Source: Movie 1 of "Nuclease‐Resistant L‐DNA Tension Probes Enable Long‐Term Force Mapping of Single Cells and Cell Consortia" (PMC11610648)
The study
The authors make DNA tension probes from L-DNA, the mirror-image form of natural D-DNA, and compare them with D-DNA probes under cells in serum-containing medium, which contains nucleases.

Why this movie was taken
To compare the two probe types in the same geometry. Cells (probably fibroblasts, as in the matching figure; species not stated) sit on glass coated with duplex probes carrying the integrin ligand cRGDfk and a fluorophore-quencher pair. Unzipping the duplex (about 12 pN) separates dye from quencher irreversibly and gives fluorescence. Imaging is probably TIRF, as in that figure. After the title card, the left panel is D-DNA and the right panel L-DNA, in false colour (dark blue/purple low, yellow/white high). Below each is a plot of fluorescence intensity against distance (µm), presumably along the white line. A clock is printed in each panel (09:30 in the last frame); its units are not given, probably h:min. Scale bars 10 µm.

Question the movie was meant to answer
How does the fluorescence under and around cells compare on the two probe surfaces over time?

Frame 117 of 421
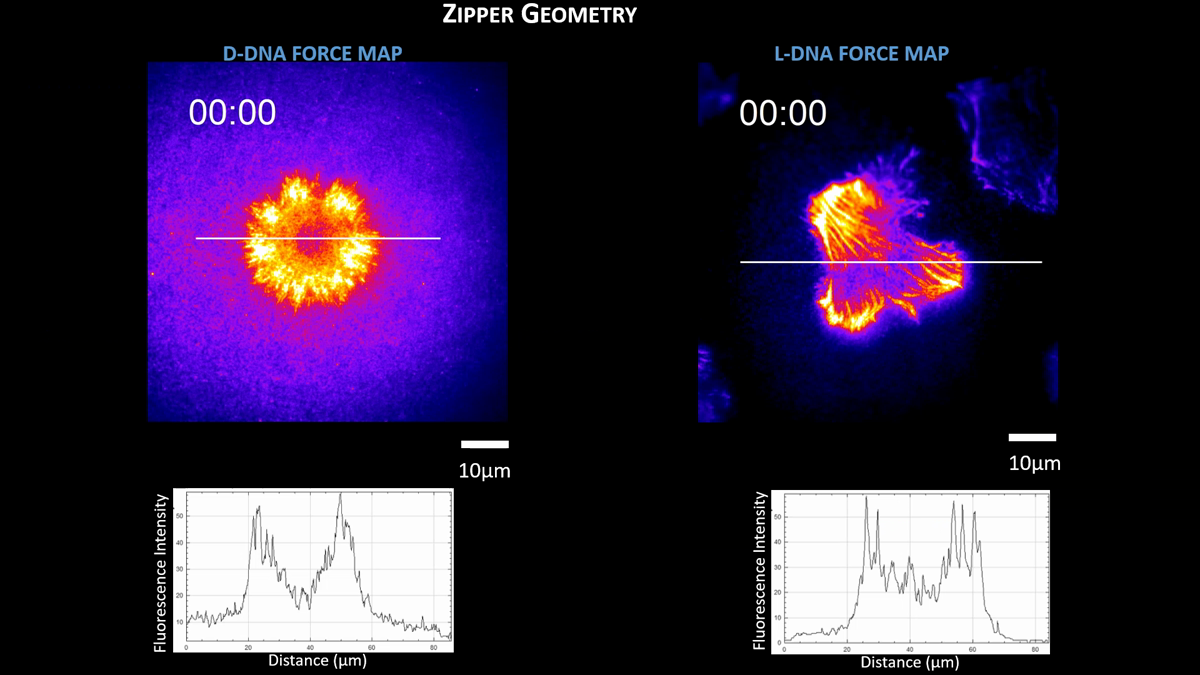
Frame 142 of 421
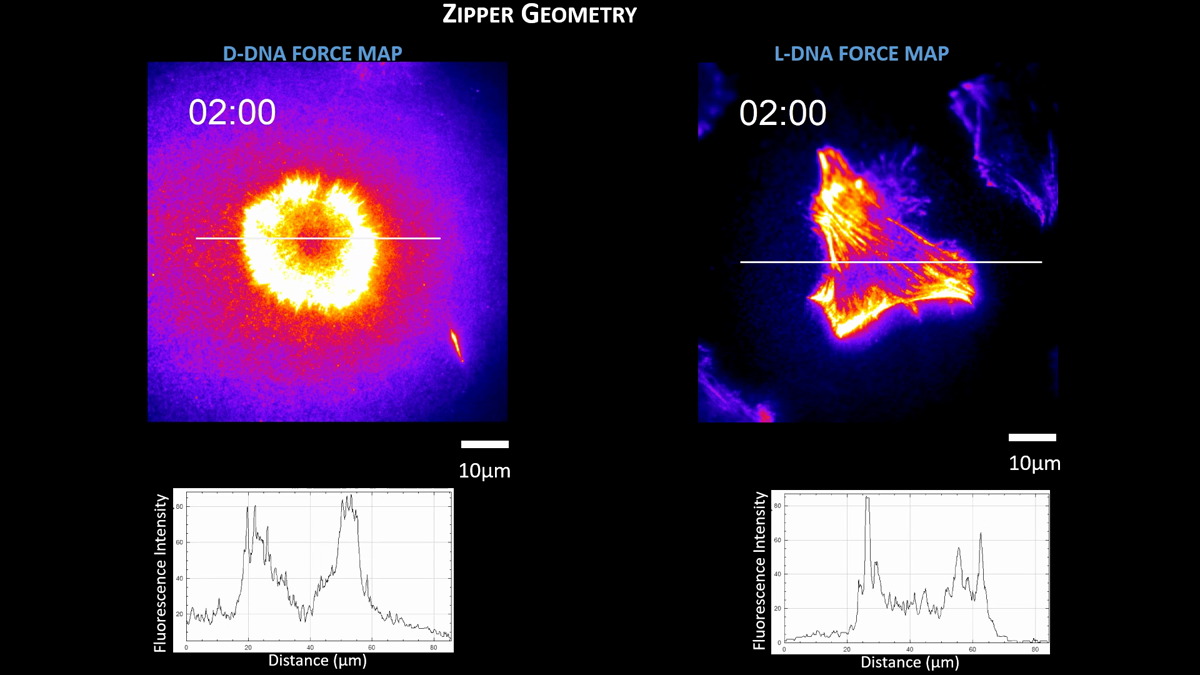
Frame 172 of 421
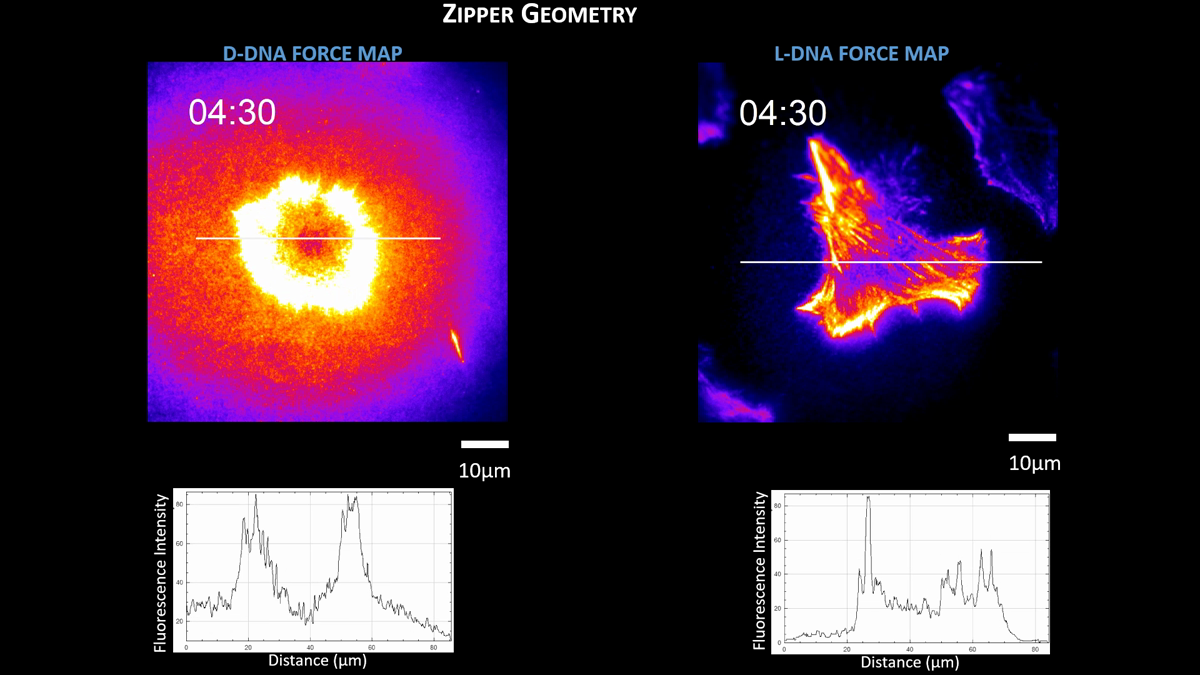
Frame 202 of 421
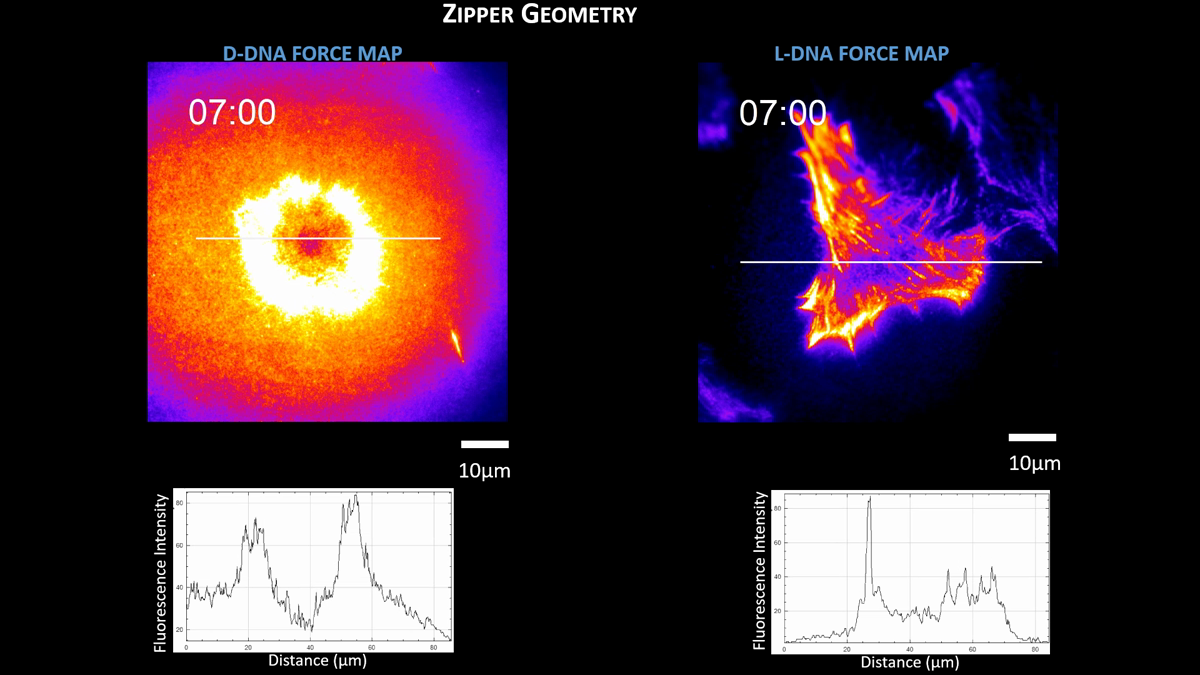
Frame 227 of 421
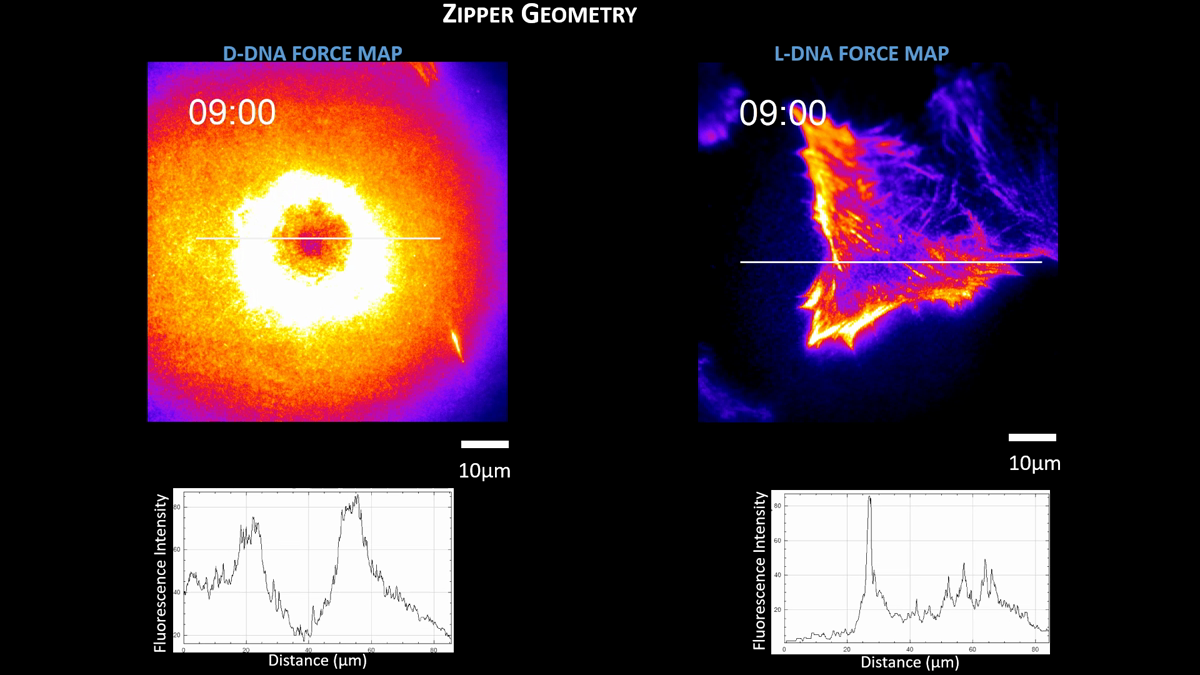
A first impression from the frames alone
Probes under the cell core escape the opening that affects the open surface, with a graded rather than sharp boundary. Seen: the core stays near 20 units for the whole recording while bare D-DNA rises from about 12 to 46, so the core goes from brighter than its surroundings to about half as bright. The profile under this cell falls gradually from ring to centre, whereas the L-DNA cell's interior is roughly flat with local spikes. Inference: limited nuclease access through the narrow cell-substrate gap, with enzyme lost or slowed at the tight peripheral adhesions, would give such a gradient. The cell footprint would then act as a diffusion-barrier assay. Loss of whole dye strands, dye uptake, bleaching that balances opening, or simply less traction toward the centre are alternatives. The gradient was already partly present at 00:00, so traction contributes to it.

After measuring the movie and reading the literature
DNA probes under one cell's centre stop brightening
In the one time-lapse cell on natural-DNA force probes in serum, the open surface brightened about threefold while the patch under the middle of the cell did not brighten after the first clock units; whether those probes were shielded from enzymes or already used up or lost was not tested.

The deciding test, an unquenched second dye to count remaining strands, was not done, and the time course rests on one cell. Cause is therefore inferred throughout.

On natural (D-) DNA tension probes, serum nuclease separates dye from quencher, so bare glass brightens without force. Movie 1 lets us ask whether this also happens under a cell. After converting false colour to display units, bare surface rose about threefold (for example 62 to 193), as a near-uniform multiple, so the illumination profile is not the cause. The core of the ring-shaped cell went 99, 110, 92. It started 1.6-2 times brighter than bare surface and ended about half as bright. The main observation holds in 1 of 1 filmed cell.

The gradient needs correcting. The fall from ring to centre is present at 00:00, sharpens by about 02:00 and then hardly changes: -16 to +3 units out to about 8 um, while bare surface gained 85-107. One quadrant rose 7-17 units, so the zone is not perfectly flat. The gradient is best read as early traction opening more probes near the rim. The true edge lies under the ring, which is clipped white, so 'graded rather than sharp' cannot be tested.

Why does the core not brighten? I lean to closed probes that are not being cut (about 45%). L-DNA cells in the same geometry often have dim centres at 3 h, so closed probes probably remain there, and TIRF optics would make dye under a cell slightly brighter. But a small enzyme should diffuse under a cell quickly. The main rival, no closed probes left (about 35%), is strengthened by dark adhesion-shaped marks at 24-48 h and by a dark annulus under a cell on nuclease-proof L-DNA hairpins. Movie 2's dark D-DNA core repeats the appearance in 1 cell, without differential change over time. Movie 3 shows no discernible footprints, and most 72 h fields lack them.

The paper comes close: it warns that background subtraction assumes equal degradation below and beside cells, and plots a cell/background ratio below 1 by 24 h, explained as noise. Its figures show dark footprints without comment. What is left as new is the single-cell time course. The closest assay found reports the opposite effect, membrane DNaseX opening DNA at macrophage contacts.

Other limits: no brightfield, approximate colour inversion, and a plot axis that disagrees with the scale bar about 1.6-fold. Fig. 4 and S9 were not opened as images.

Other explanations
1. Depleted or exhausted core: strands already removed, or all remaining probes already open, so nothing is left to light up. About 35%. For: dark adhesion-shaped streaks and scalloped rims at 24-48 h on D-DNA; dark annulus on L-DNA hairpins (there Table S1 puts the dye on the ligand strand, so the chemistry differs); ventral forces reported to exceed biotin-neutravidin strength (PMC6940367, abstract only); early rise in the interior that then stops, as exhaustion would also give. Against: in the zipper probe the dye is on the anchored strand, the core is the low-traction region, and core brightness stays within about 17%.
2. Opening balanced by loss, uptake or bleaching. About 12%. Against: bare surface rises linearly under the same light; L-DNA interiors fade only about 10-28%, far less than the roughly 100-130 units to be cancelled; the balance would have to hold over a range of radii and starting brightness.
3. Less traction at the centre. Very likely contributes to the static gradient, but does not explain the missing nuclease opening. Under 3% as a full explanation.
4. Optics or display (index effect, illumination, clipping, released dye in solution that the cell excludes). About 5%. Illumination is multiplicative, the core is below clipping, and a rough estimate with an assumed probe density gives under 1 solution dye per square micrometre in the TIRF layer.

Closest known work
Nearest opened: PMC11610648 (source): same data, with dark footprints, a ratio below 1 and the equal-degradation warning. Left as new: the time course in one cell showing that the interior stops rising while bare surface keeps rising, and that the interior gradient is early and static.
PMC13649258 (opened, passages): surface-immobilised nuclease sensor with the same kind of readout; macrophages open DNA at contacts through membrane-bound DNaseX. Same assay principle, opposite sign.
PMC10360067 (opened, passages): nuclease degradation of ordinary DNA tension probes over 6 h, probe dissociation and internalised signal; the passages read do not compare opening under and beside cells.
PMC6940367 (not opened, abstract only): ventral forces above biotin-neutravidin strength; supports the loss rival.
From memory only, not found in searches: zones under spread phagocytes that exclude large proteins.

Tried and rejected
Graded penetration of enzyme from the edge: not supported in the visible interior after 01:30, though one quadrant rose slightly and the ring itself is unreadable. Illumination profile: bare rise is a uniform multiple. Bleaching balancing opening: L-DNA fade too small. TIRF index effect: wrong sign. Core clipping: none inside about 30 px. Movie 2 as clean support: rejected because its L-DNA control also has a dark annulus, its chemistry differs and its core shows no differential change. Literature searches found no report of tension probes shielded from serum nuclease under cells; they match titles and abstracts of open papers only.

